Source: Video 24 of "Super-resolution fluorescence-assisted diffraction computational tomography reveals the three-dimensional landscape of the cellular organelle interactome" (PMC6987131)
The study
The authors build a microscope that pairs optical diffraction tomography (ODT), which maps refractive index in 3D without labels, with structured illumination fluorescence imaging. They use it to follow organelles in living cells, including low-index vesicles they call dark-vacuole bodies (DBs).

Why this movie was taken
It belongs to a set of time-lapse recordings following DBs and neighbouring organelles, here with a mitochondrion and tubular endoplasmic reticulum (ER). The cell is probably COS-7, the paper's main line; the text does not state it for this movie. No treatment is mentioned. Single grey-scale ODT panel, no fluorescence: brighter means higher refractive index (Δn bar, -0.013 to 0.027). In the paper, DBs are darker than the cytosol, mitochondria are worm-like, and ER tubules are dim. No structures are labelled in the first and last frames. Clock (read as min:s) 00:00 to 08:15, 100 frames, about 5 s apart. Scale bar 1 µm.

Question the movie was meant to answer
How do a DB, a mitochondrion and ER tubules move and lie relative to one another over several minutes?

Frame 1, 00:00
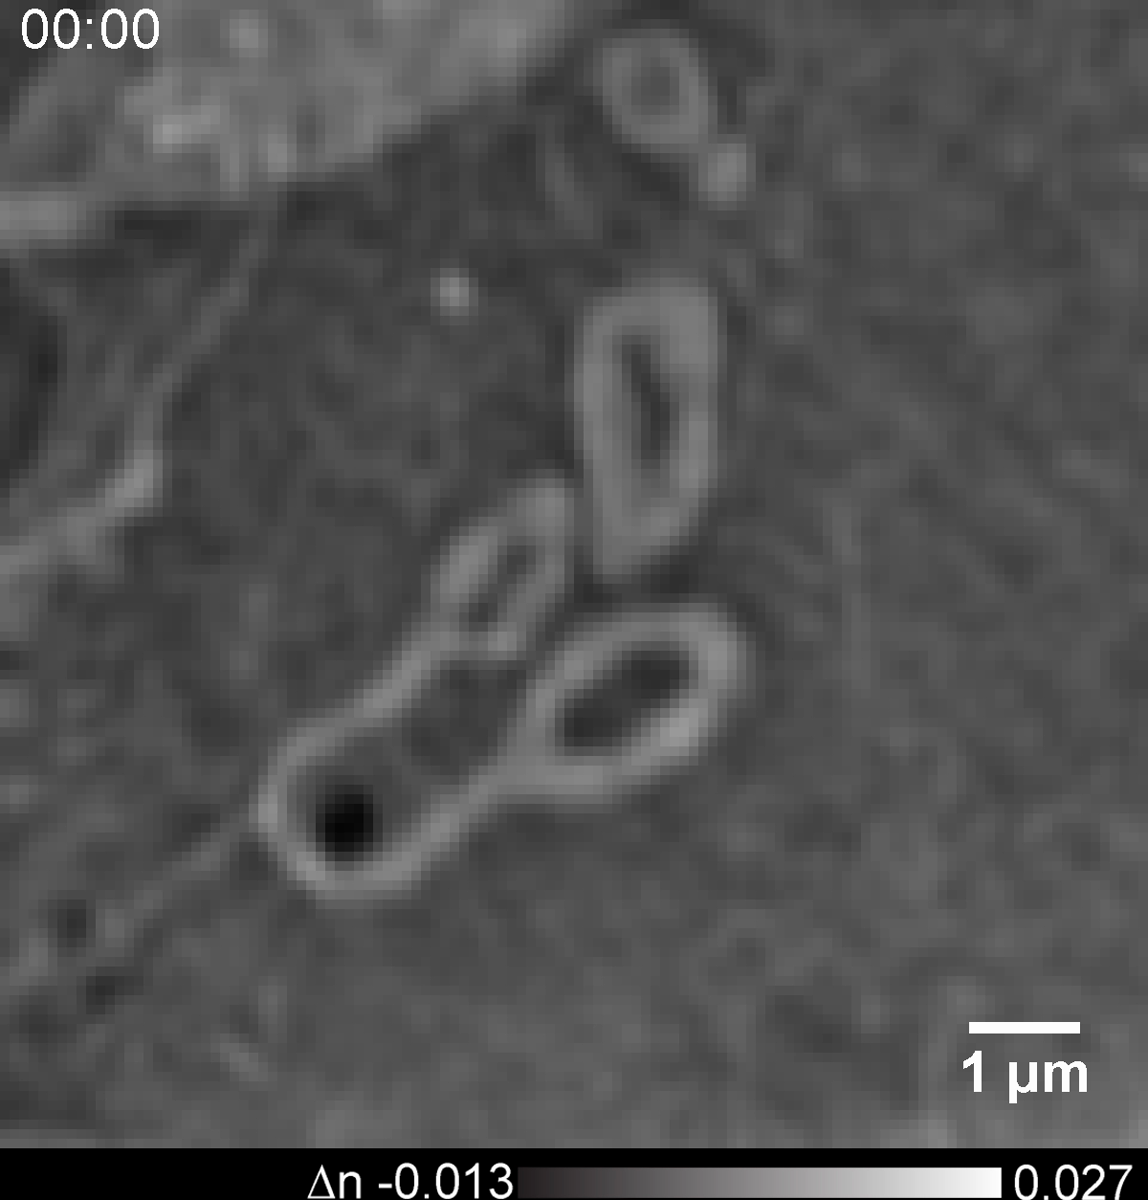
In this small patch of cytoplasm, mitochondria, ER tubules and a dark-vacuole body share a crowded space, with contrast coming only from refractive index. Mitochondria are packed with protein and folded membrane, so they stand out above the cytosol. The DB falls well below it, which implies a dilute, watery lumen. In mammalian cells generally, motors carry such organelles along microtubules, while ER tubules slide, branch and form contacts that can tether mitochondria and vesicles. The recording asks whether these neighbours travel together, hold one another in place or simply pass by.

At the start, the mitochondria are strongly curved rather than straight worms. One, about 0.4 µm thick, bends into a U that appears continuous with closed loops at its open end, though folded or overlapping mitochondria could look the same. Separate ring-like profiles lie beyond it. Donut mitochondria are linked to stress in other work, but nothing here establishes stress.

A DB roughly 0.5 µm across sits in the closed end of the U, close to its inner edge; one frame cannot tell tethering from chance confinement. A faint strand running from the outside of that bend toward two smaller low-index spots is probably an ER tubule.

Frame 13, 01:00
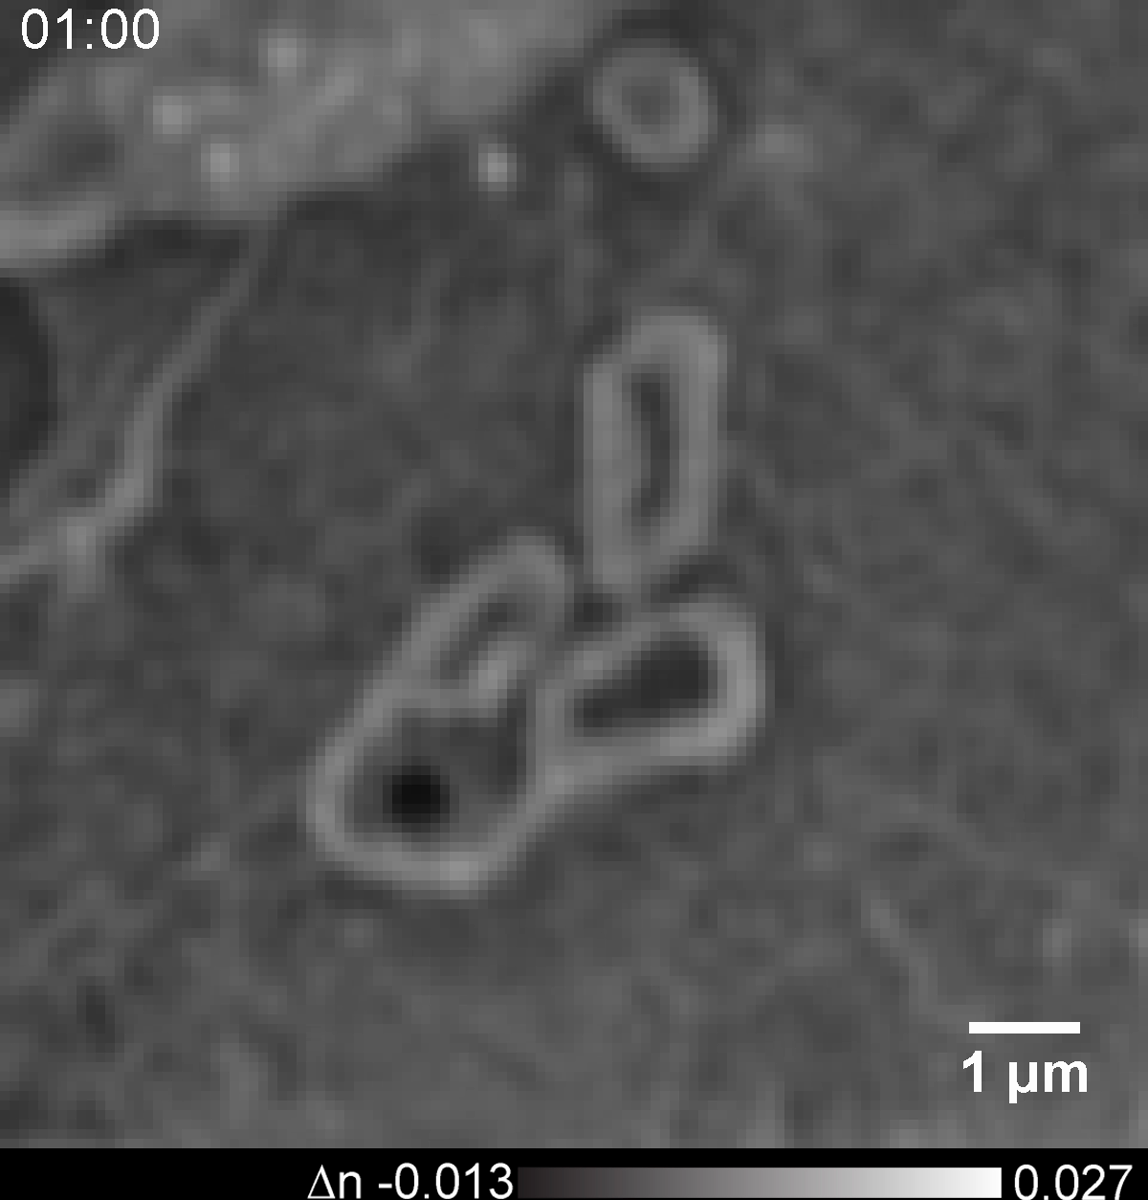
The mitochondrion and the DB move together here, in a slow stretch followed by a quick recoil. Over the first 40 s the bend of the U is drawn outward by about 0.4 µm and narrows around the DB, while the loop at its opposite end tapers to a point, as if the organelle were pulled from both ends. By 00:50 both ends have rounded up and the bend has pulled back. The DB retreats roughly 0.8 µm in that 10 s, most of it in the first 5 s, then another 0.3 µm by 01:00.

This looks like tension being released, probably because motors or an ER contact let go. The faint strand outside the bend is dimmer than at the start but can still be followed up to the outer arm after the recoil, so nothing here shows it detaching.

The DB now lies slightly clear of the inner edge, which weakens the case for tight attachment there; loose tethering, caging or shared cytoplasmic flow would all fit. Nearby, a dense granule, perhaps a lipid droplet or lysosome, jumps about 1 µm between 00:35 and 00:40, a pace compatible with motor transport, while the separate elongated mitochondrion barely moves.

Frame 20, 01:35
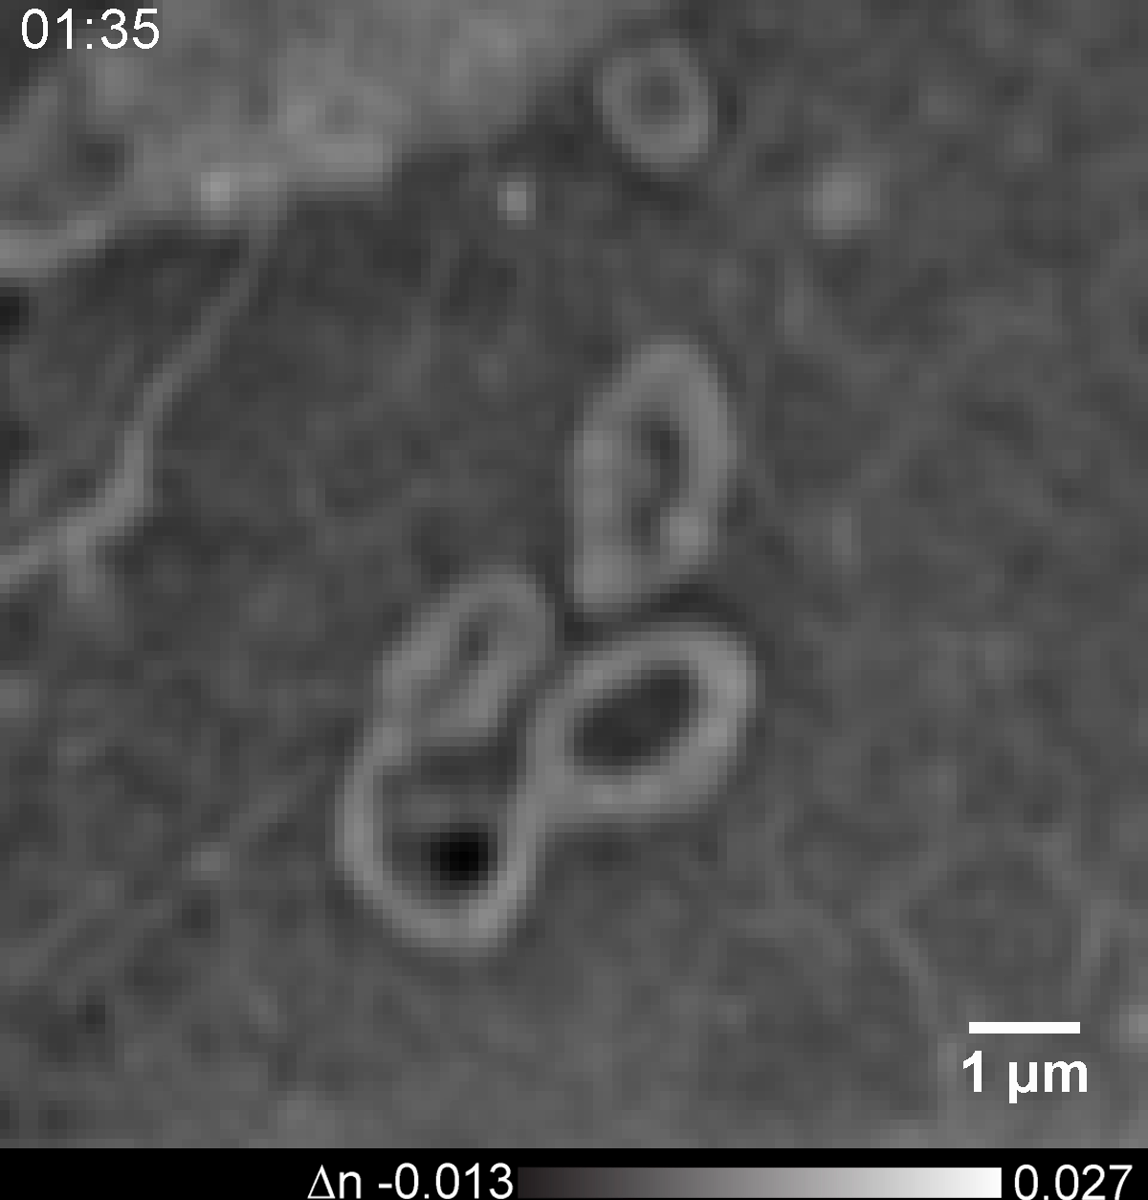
The mitochondrion goes through further pulls and recoils, and the DB follows each one, so the pair's earlier joint movement was not a one-off. From 01:00 to 01:10 the bend rounds up and the DB shifts about 0.6 µm across it, then shifts back by a similar amount as the bend lengthens and the adjoining loop narrows by 01:20. The bend then relaxes partly, stretches into a thin finger at 01:30 and shortens by 01:35, carrying the DB back about 0.6 µm in 5 s. The mitochondrion's outer arm now kinks near the smaller loop, as an elastic tube might when tension drops.

Intermittent motor pulling or ER traction could drive this. The DB shifts between sides of the bend, which favours caging or a loose tether over one fixed contact, though 5 s sampling cannot show which organelle leads. The outer strand stays in place and about equally faint through these cycles, so it shows no sign of pulling and releasing the bend. Elsewhere, faint branched strands, probably ER, become clearer.

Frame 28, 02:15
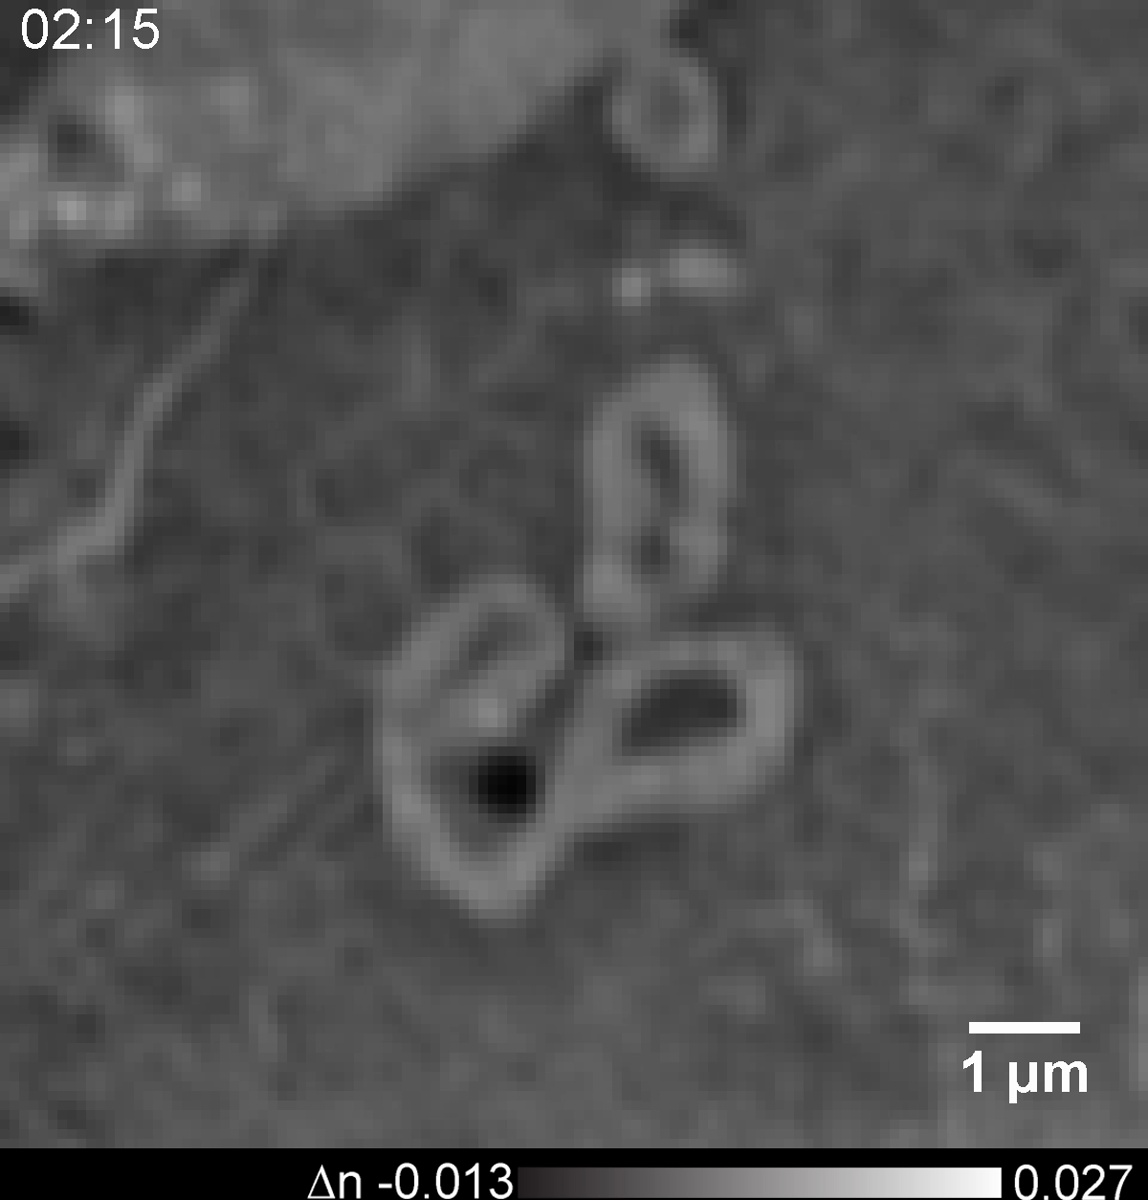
The DB now moves partly independently of the mitochondrion. Until 01:55 it wobbles near the closed end of the U; between 01:55 and 02:10 it travels about 0.65 µm toward the smaller loop, more than twice as far as the bend retreats. By 02:15 it lies beside that loop's inner tip, with more cytoplasm between it and the now pointed bend. This weakens a fixed attachment to the bend and favours caging, though a slack tether or the DB's own motor could also explain it.

The larger loop squares off by 02:00, then tapers toward the neck while its far end reaches outward, so force is probably shifting to that side. The strand outside the U stays put as the nearby mitochondrial arm moves away, which argues against it being the main puller.

Farther off, a dense granule covers about 1.3 µm in 5 s, fast enough for motor transport. By 01:50 it and a smaller granule lie side by side, where they remain distinct, showing pairing but no fusion.

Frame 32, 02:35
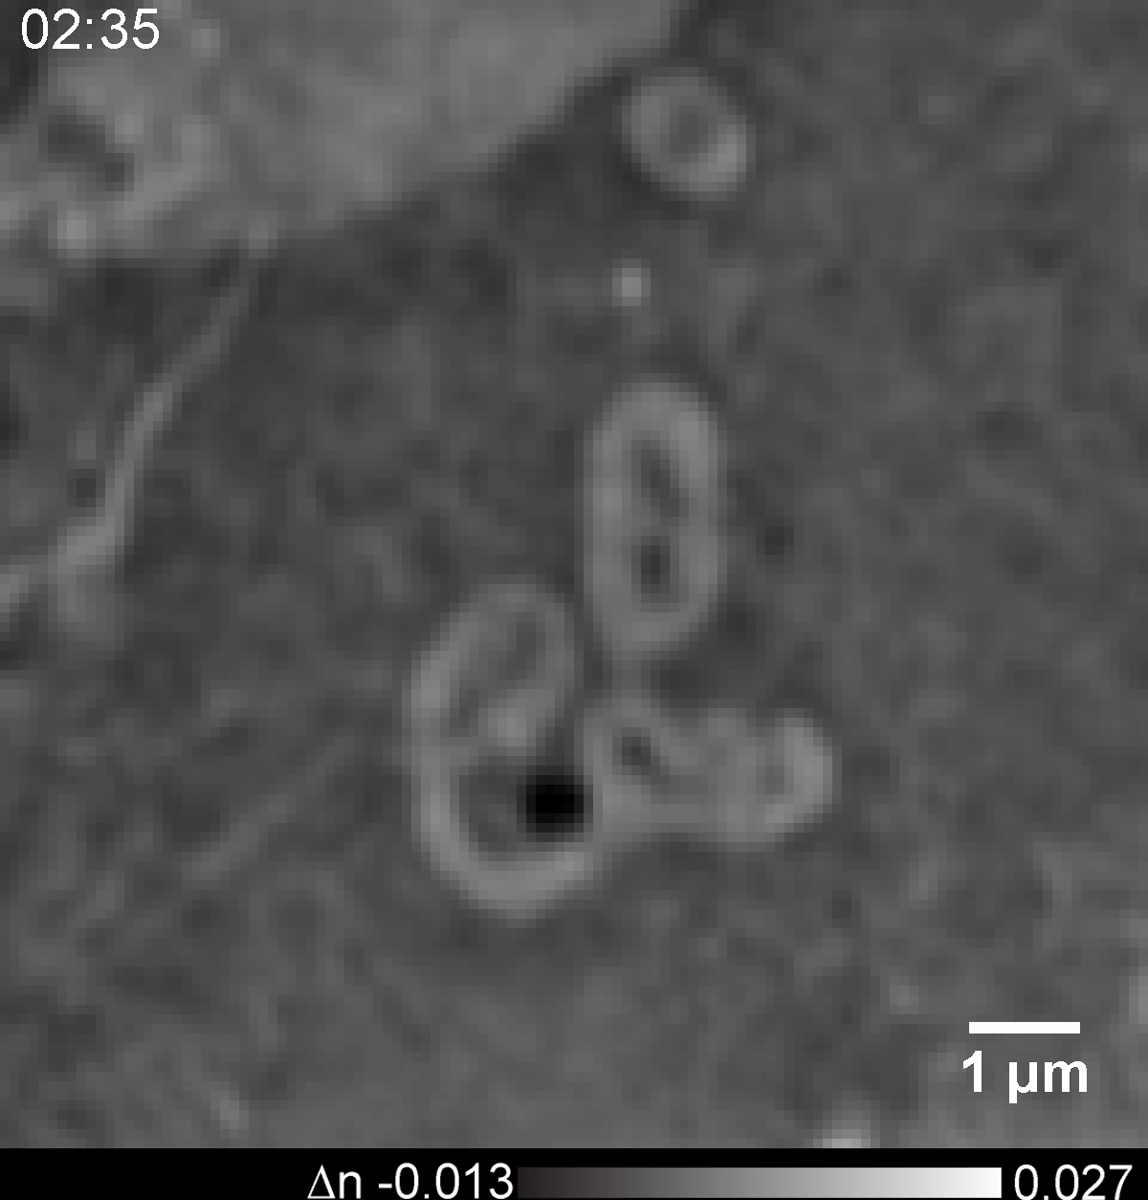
The mitochondrion's larger loop collapses while its U-shaped bend relaxes, so the load on this organelle has shifted again. Between 02:15 and 02:30 the loop flattens into a slot and puts out a short side stub. By 02:35 the stub is gone and the loop's sides have met along its middle, leaving a small gap near the neck and a faint one at the knobby far end. Motor pulling along the long axis, then loss of side tension, could do this; twisting or tilting out of focus would look similar. Neither fission nor fusion is established.

The DB barely moves until 02:25, then crosses about 0.3 µm to the neck-side arm as the pointed bend rounds. In the last 5 s the DB and U shift together by roughly 0.2 µm. Partial independence followed by joint movement again suits caging or a slack tether.

The granule pairing was brief: one is gone by 02:20 and the other has not enlarged, so departure or defocus is likelier than merging.

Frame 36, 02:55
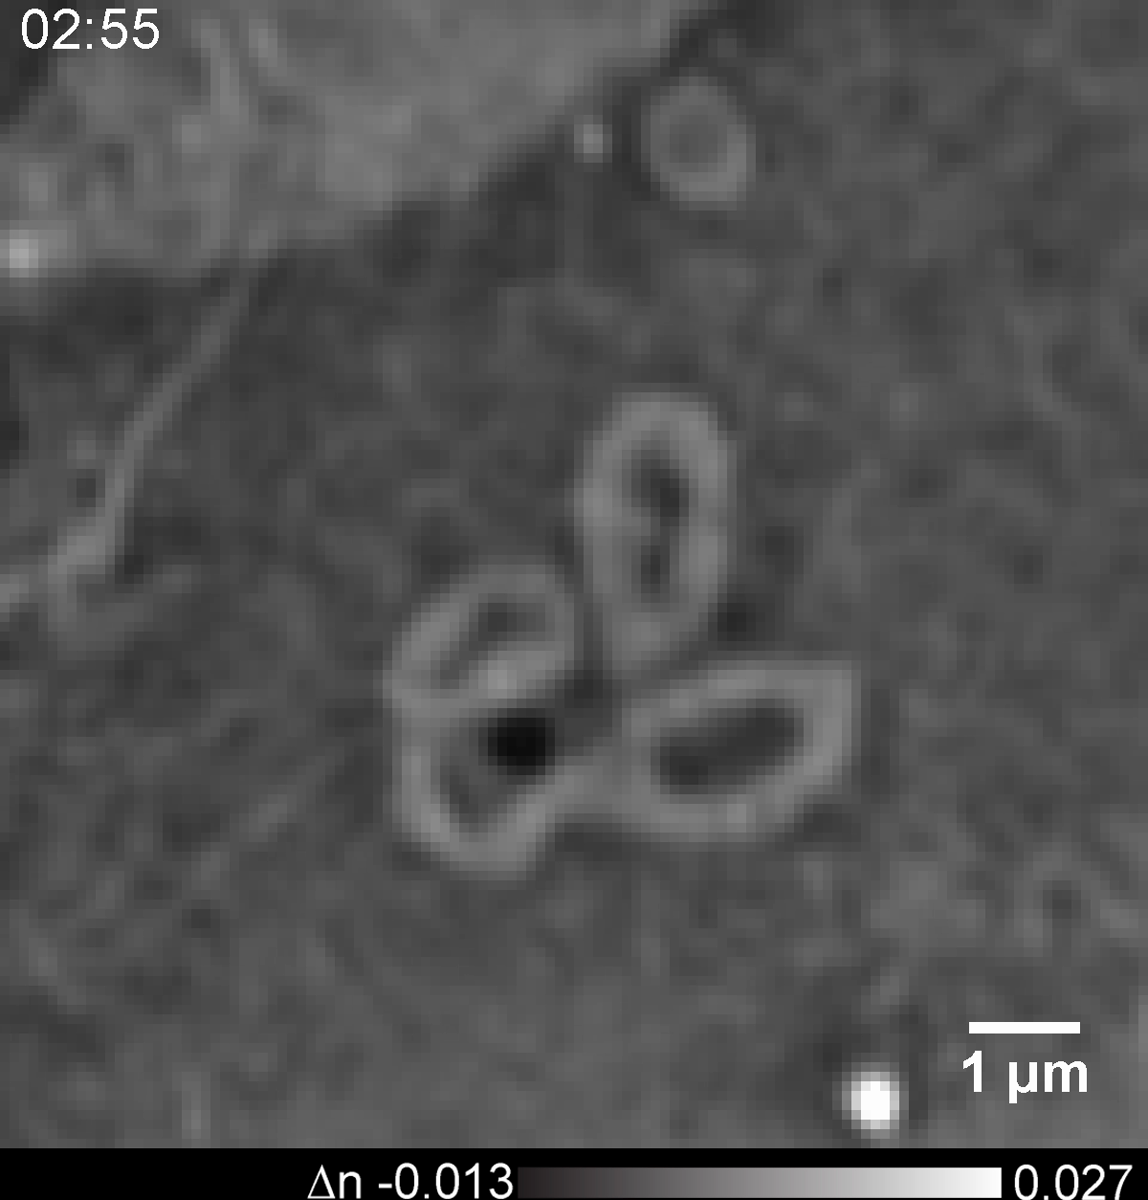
The mitochondrion's larger loop springs back open, so its collapse was reversible: the sides had been pressed together or tilted, not lastingly fused. A waisted slot appears by 02:40, becomes continuous by 02:45 and widens through 02:55, when its outer corner is drawn out. Membrane elasticity and renewed pulling on that corner could both contribute.

Meanwhile the U-shaped bend tapers to a blunt point by 02:50, then retracts about 0.3 µm in the last 5 s, and the outer arm kinks more sharply beside the smaller loop. The DB does not simply follow the bend: it drifts about 0.6 µm in small steps, leaving the neck-side arm and ending just beneath the smaller loop. It changes neighbours without leaving the U, which again favours caging or a slack tether. The faint outer strand hardly shifts, so it gives no sign of driving this.

Farther off, a small granule pauses until 02:45, then covers about 0.9 µm in 5 s and continues toward the denser region, a pause-and-run pattern typical of motor transport.

